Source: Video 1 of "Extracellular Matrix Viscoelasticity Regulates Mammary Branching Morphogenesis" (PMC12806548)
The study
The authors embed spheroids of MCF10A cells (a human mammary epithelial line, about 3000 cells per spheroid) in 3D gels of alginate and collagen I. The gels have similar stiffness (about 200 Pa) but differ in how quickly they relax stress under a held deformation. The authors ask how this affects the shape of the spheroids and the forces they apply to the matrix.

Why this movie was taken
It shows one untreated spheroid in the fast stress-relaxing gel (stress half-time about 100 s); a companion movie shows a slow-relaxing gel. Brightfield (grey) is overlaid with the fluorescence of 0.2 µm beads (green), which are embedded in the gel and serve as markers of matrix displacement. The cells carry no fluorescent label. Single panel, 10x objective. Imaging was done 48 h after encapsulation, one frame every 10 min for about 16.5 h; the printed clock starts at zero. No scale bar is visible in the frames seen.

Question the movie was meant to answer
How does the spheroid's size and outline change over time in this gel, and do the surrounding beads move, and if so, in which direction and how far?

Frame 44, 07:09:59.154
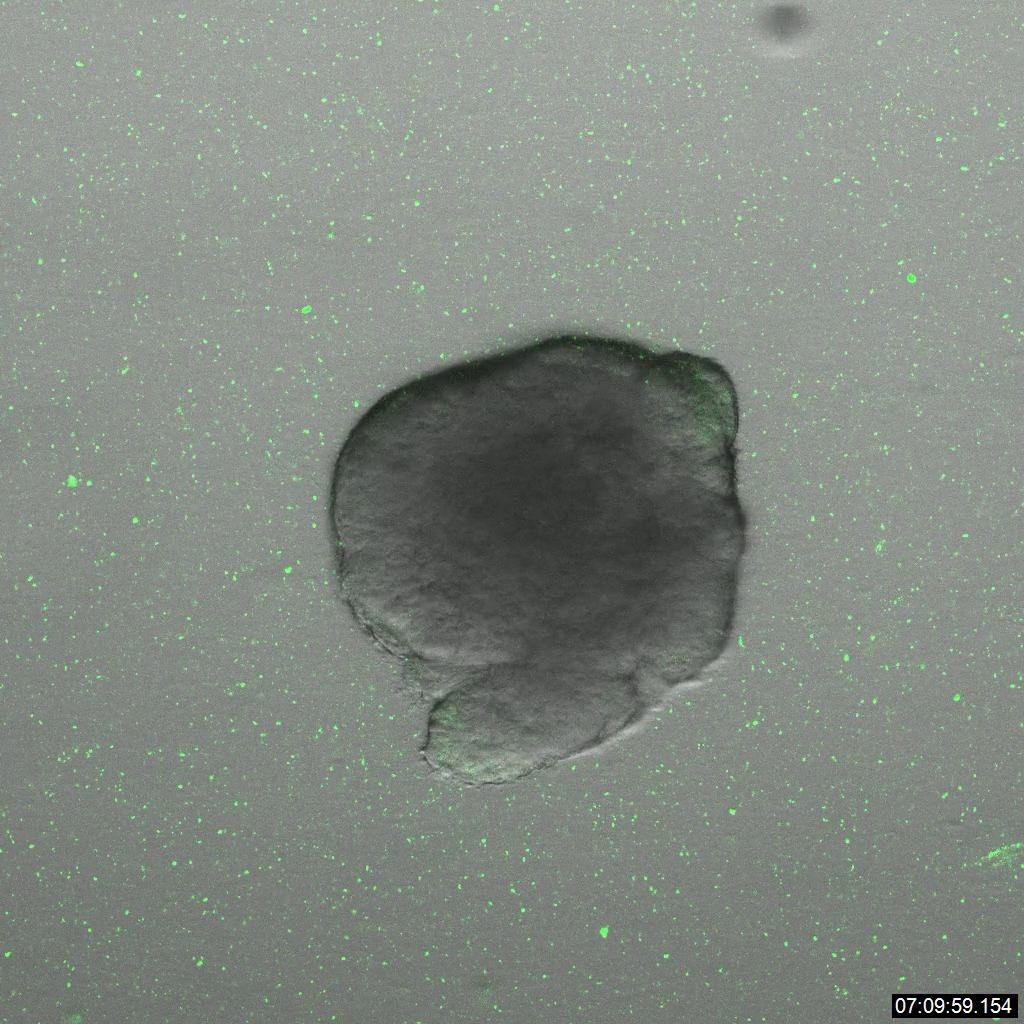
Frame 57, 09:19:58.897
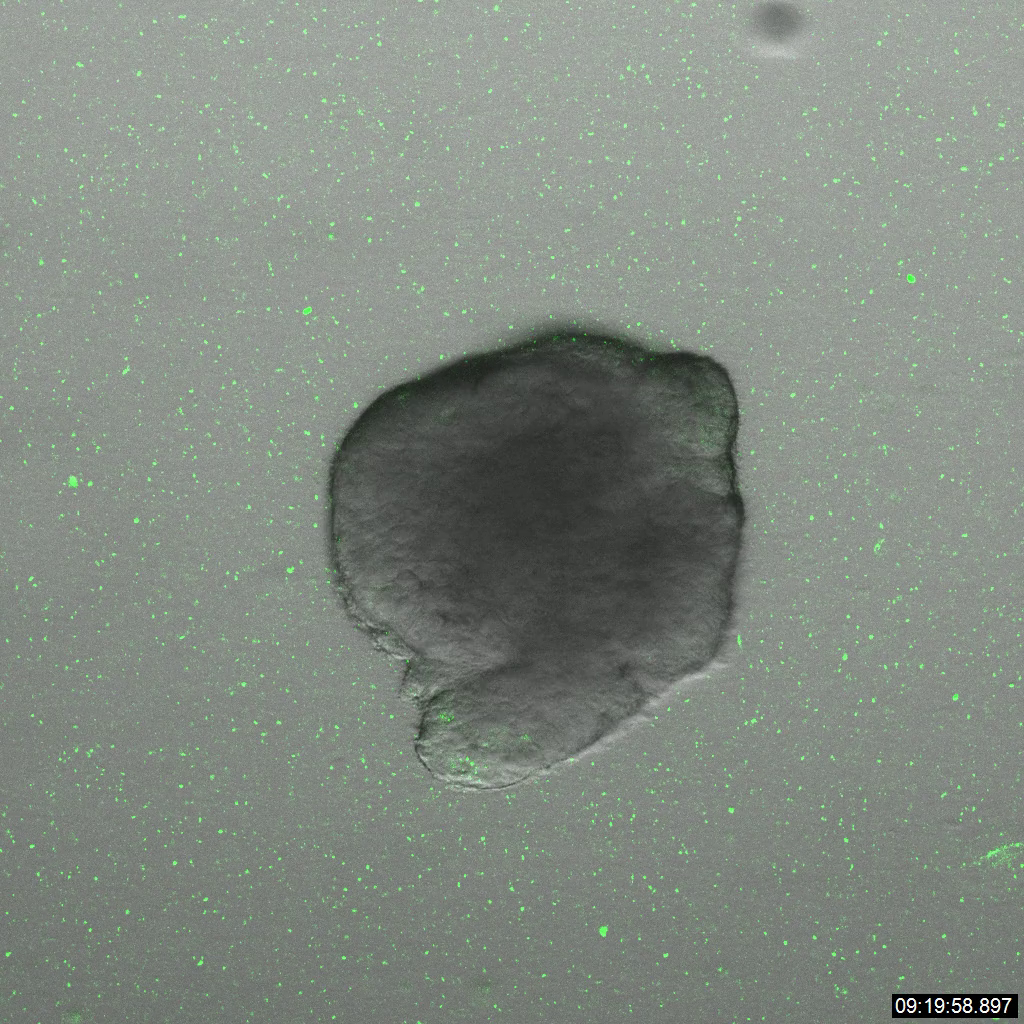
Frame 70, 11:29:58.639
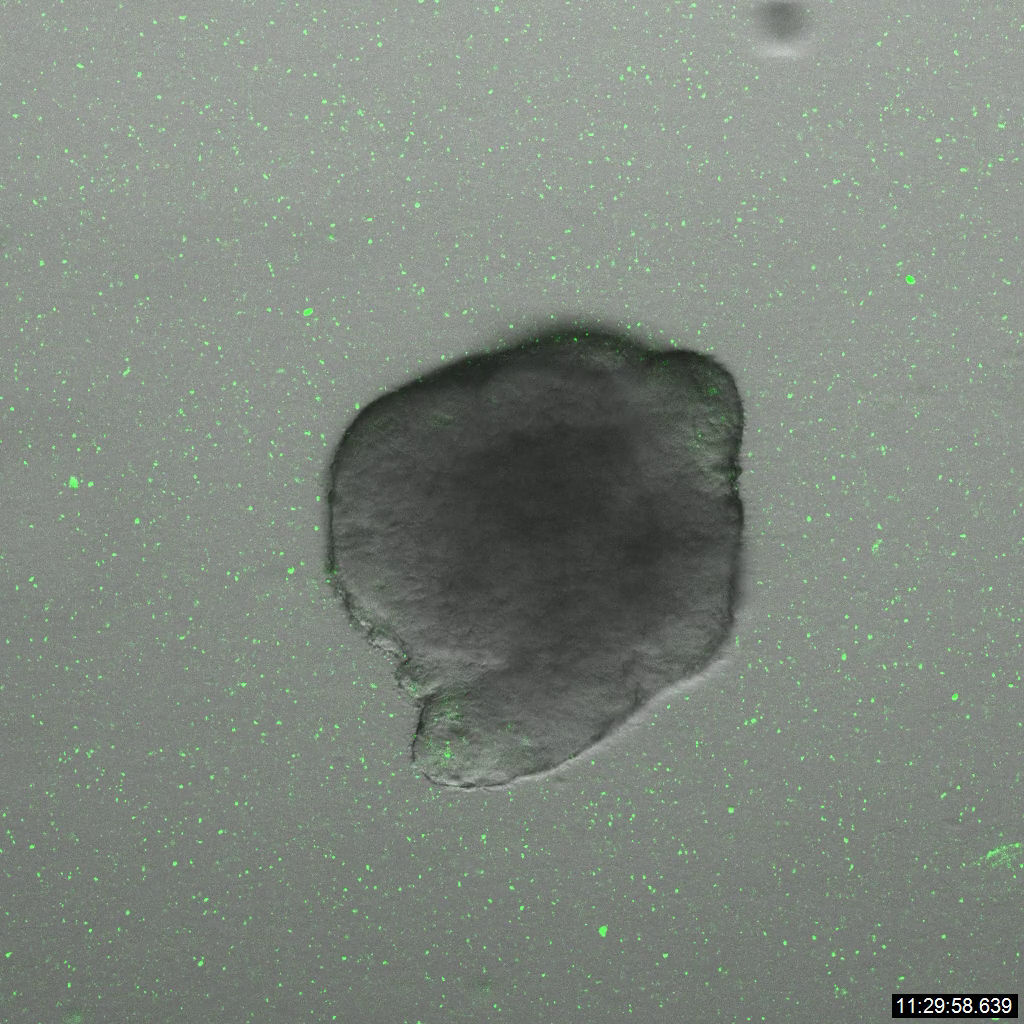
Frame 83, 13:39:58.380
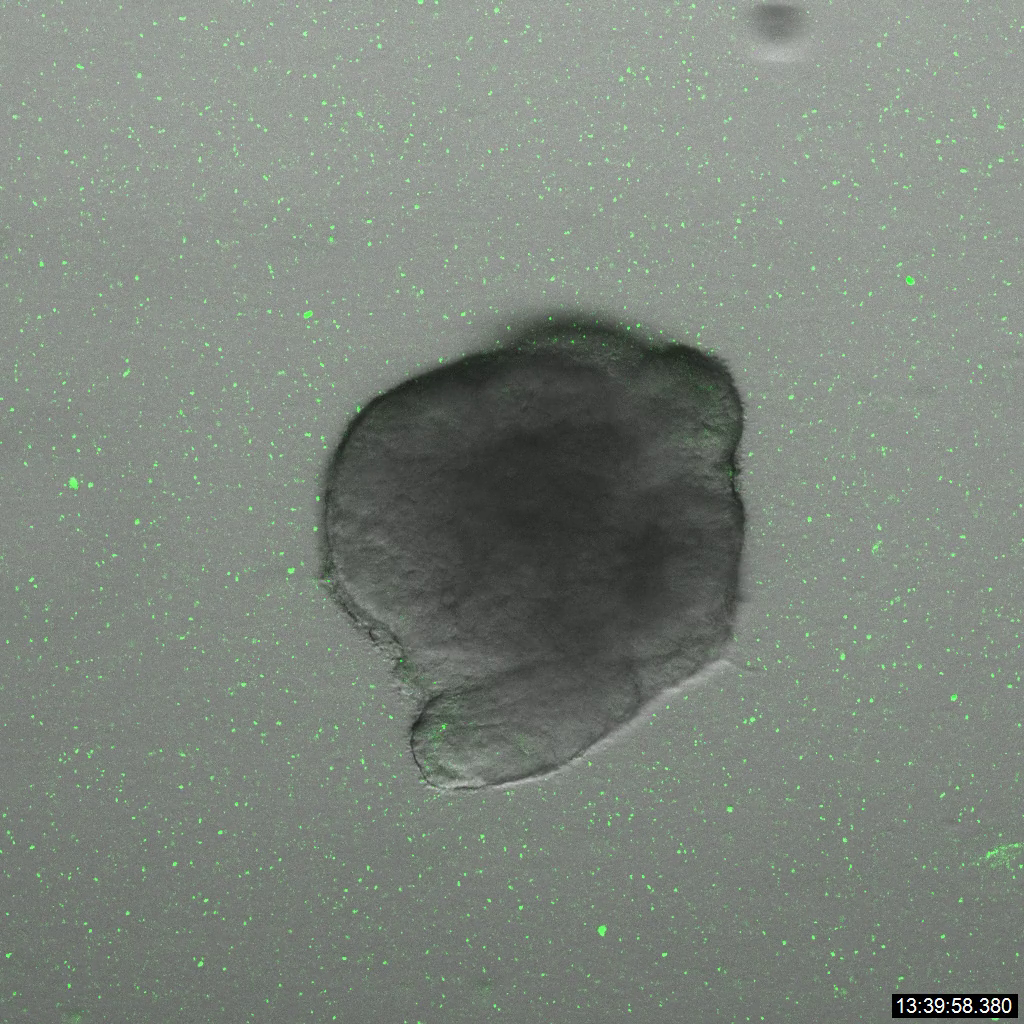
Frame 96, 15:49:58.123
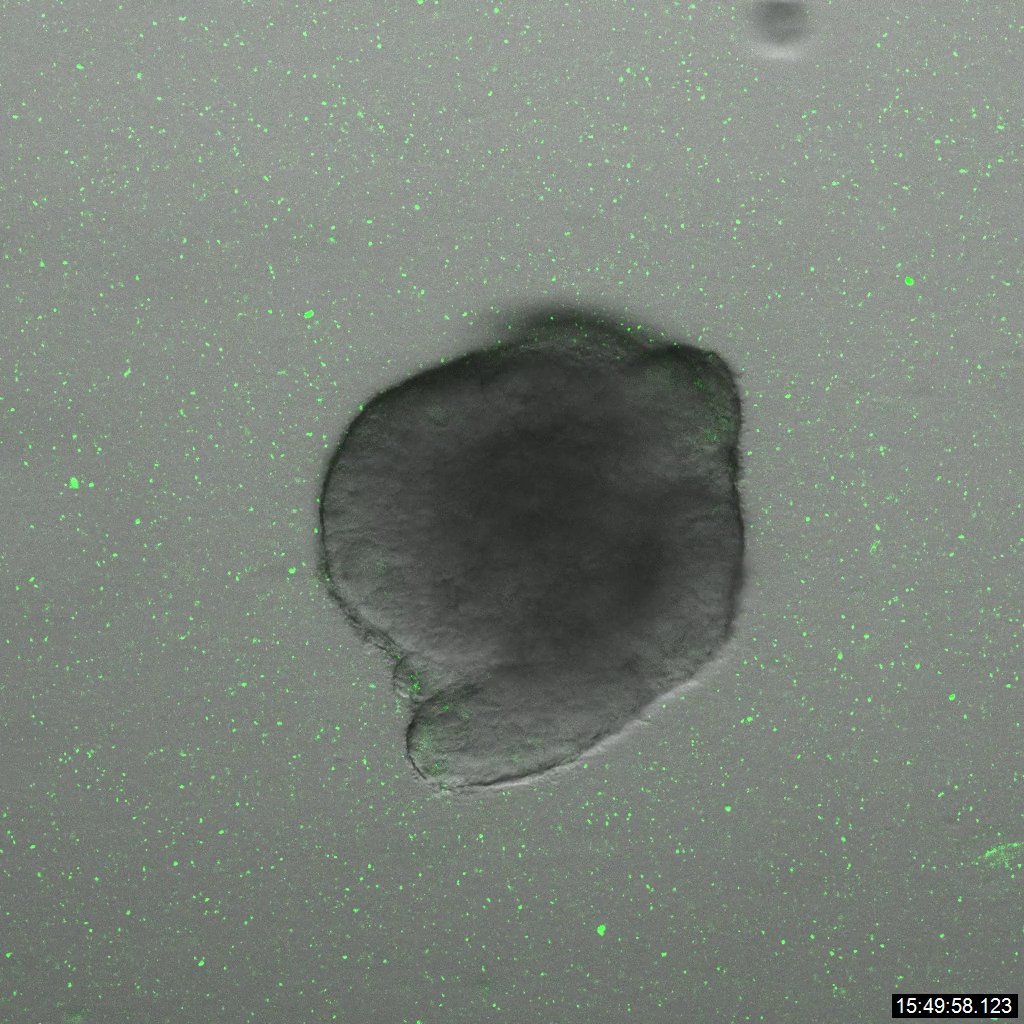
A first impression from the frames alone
The fastest-growing cap may be a new bud sliding over or under the imaged gel, with the old margin still beneath it. Seen: the cap rises gradually, stays blurred while neighbouring edges are sharp, and from about frame 77 an arc resembling the earlier margin remains visible inside it. Sharp bead spots lie between this arc and the cap's outer edge. From the notes: beads beyond the cap move inward least. Inference: an out-of-plane lobe may be spreading across the view without displacing the gel in the focal plane. This explains the blur, the persistent arc, the beads inside the outline and the weak displacement together, better than in-plane expansion offsetting traction. It would be a third bud, one that initiates during the recording.

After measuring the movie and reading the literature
A spheroid bulge grows outside the bead plane
In one breast-cell spheroid, a blurred bulge spread across the view over seven marker beads without pushing any of them outward, so it probably lies above or below the imaged gel slice.

What cannot be tested comes first. There is no z-stack or membrane label, so the depth of the cap was never measured directly. Growth cannot be separated from tilt, nor a bud from a broad dome. All claims concern one cap on one spheroid.

The blurred cap is real. On the upper margin beside the rounded lobe its outline advances about 40 px, changing pace near frame 27 rather than 44, and its edge widens from 9 to 16 px while left and upper edges stay sharp. Gel beads remain equally sharp, so focus drift is not the cause.

The first reader's proposed test was to follow beads as the cap covers them. Seven of seven beads crossed by the edge between frames 44 and 99 moved inward by 2-5 px while the edge moved 29 px outward, and five ended 23-31 px inside the outline. All 19 tracked beads in the cap sector, not all of them covered, moved inward; injected outward shifts were recovered. The limit of bead-bearing gel stayed at r about 240. I therefore place the cap outside the bead plane, at 0.88.

Several measurements weaken this. Ten beads were crossed at other margins, and nine moved inward too, though only 7-13 px deep: outline and bead plane disagree slightly all round, and the cap is the extreme. Five of 14 darkened cap beads lost over 30% of their brightness, two over 70%, so placing the cap on the side away from the objective is only a leaning. Two beads at its right side average +3.3 px outward. The inner arc is faint and fading, and the dark rim mostly moves out with the cap.

"A third bud that initiates during the recording" is not supported: about six beads already lay inside the outline at frame 7, so an overhang existed from the start.

The slow-gel movie shows a visible example of the optics: a blurred branch lengthens where 16 of 16 beads stay trackable.

The source paper reports buds in fast gels and captions this movie as isotropic expansion with pushing displacements. Fig 4A appears to be another spheroid; Figs 1-3 show buds but not this cap. In this spheroid beads move inward in most sectors after frame 44, and 45° of the perimeter supplies 34% of the area gained.

The nearest opened paper is the source itself; single-slice displacement analysis is also used in PMC7192581. What is new is a caution for this movie: at the cap, outline and bead displacement should not be compared.

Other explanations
1. In-plane expansion offset by traction (0.04). Needs beads swept, lost or hidden at the edge. Against: 0 of 19 lost, 7 of 7 crossed beads inward.
2. Cells advancing in-plane around beads that stay put (0.06). For: 10 beads crossed at other margins are not pushed either, and tissue encloses beads in the neighbouring lobe. Against: crossing depth in the cap is two to three times greater, the bead-bearing limit is fixed and the edge blurs.
3. Tilt or rotation bringing an existing out-of-plane bulge into silhouette (0.25, a cause within the out-of-plane reading). For: overhang present from the start. Against, weakly: none of 12 sectors loses area over f7-99; tilt need not cause a loss.
4. Focus drift (below 0.02). Against: constant bead sharpness, other edges stay sharp.
5. Overlay or compression artefact (below 0.01). Against: gradual, visible in the grey channel alone.

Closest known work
Nearest: PMC12806548 (source, opened). Same: buds in this fast gel. Left as new: only that, in this one movie, a bulge spreads outside the bead plane, so outline and bead motion disagree there.
PMC7192581 (opened at passages): tumour spheroids in collagen, displacements from one equatorial slice assuming near-spherical symmetry. Same single-slice practice; passages read describe no out-of-plane bud.
PMC8115695 (opened at passages): beads pulled towards mammary organoid branch tips with alternating contractions. Primary organoids in collagen; passages read do not treat branches outside the bead plane.
PMC12466923 (opened at passages): fast relaxation prevents invasion of mammary clusters; no bead or out-of-plane match found.
PMC10112963, PMC10805323, PMC13639091: search results only, not opened.
That a transmitted-light outline includes out-of-focus tissue while confocal beads report one slice is established knowledge.

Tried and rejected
- First bead tracker printed nothing; replaced.
- Corner phase correlation gave an impossible shift in one corner from f1; bead-by-bead tracking used instead.
- "All 19 beads were covered": wrong, the 19 include beads never crossed; only 7 were strictly crossed.
- "Covered beads keep their brightness": true for 9 of 14 only.
- "Unpushed beads prove out-of-plane" taken alone: rejected, since 9 of 10 beads crossed at other margins also moved inward. Crossing depth, blur and the fixed bead limit carry the argument.
- Persistent old margin as strong evidence: arc is faint and fading.
- In-plane positive control within this movie: none found; at the lower left the edge advanced 21 px but 0 beads were crossed, so injected shifts served instead.
- Slow-gel tip displacements (max 33 px, 7 lost) may include mistracks; not used.

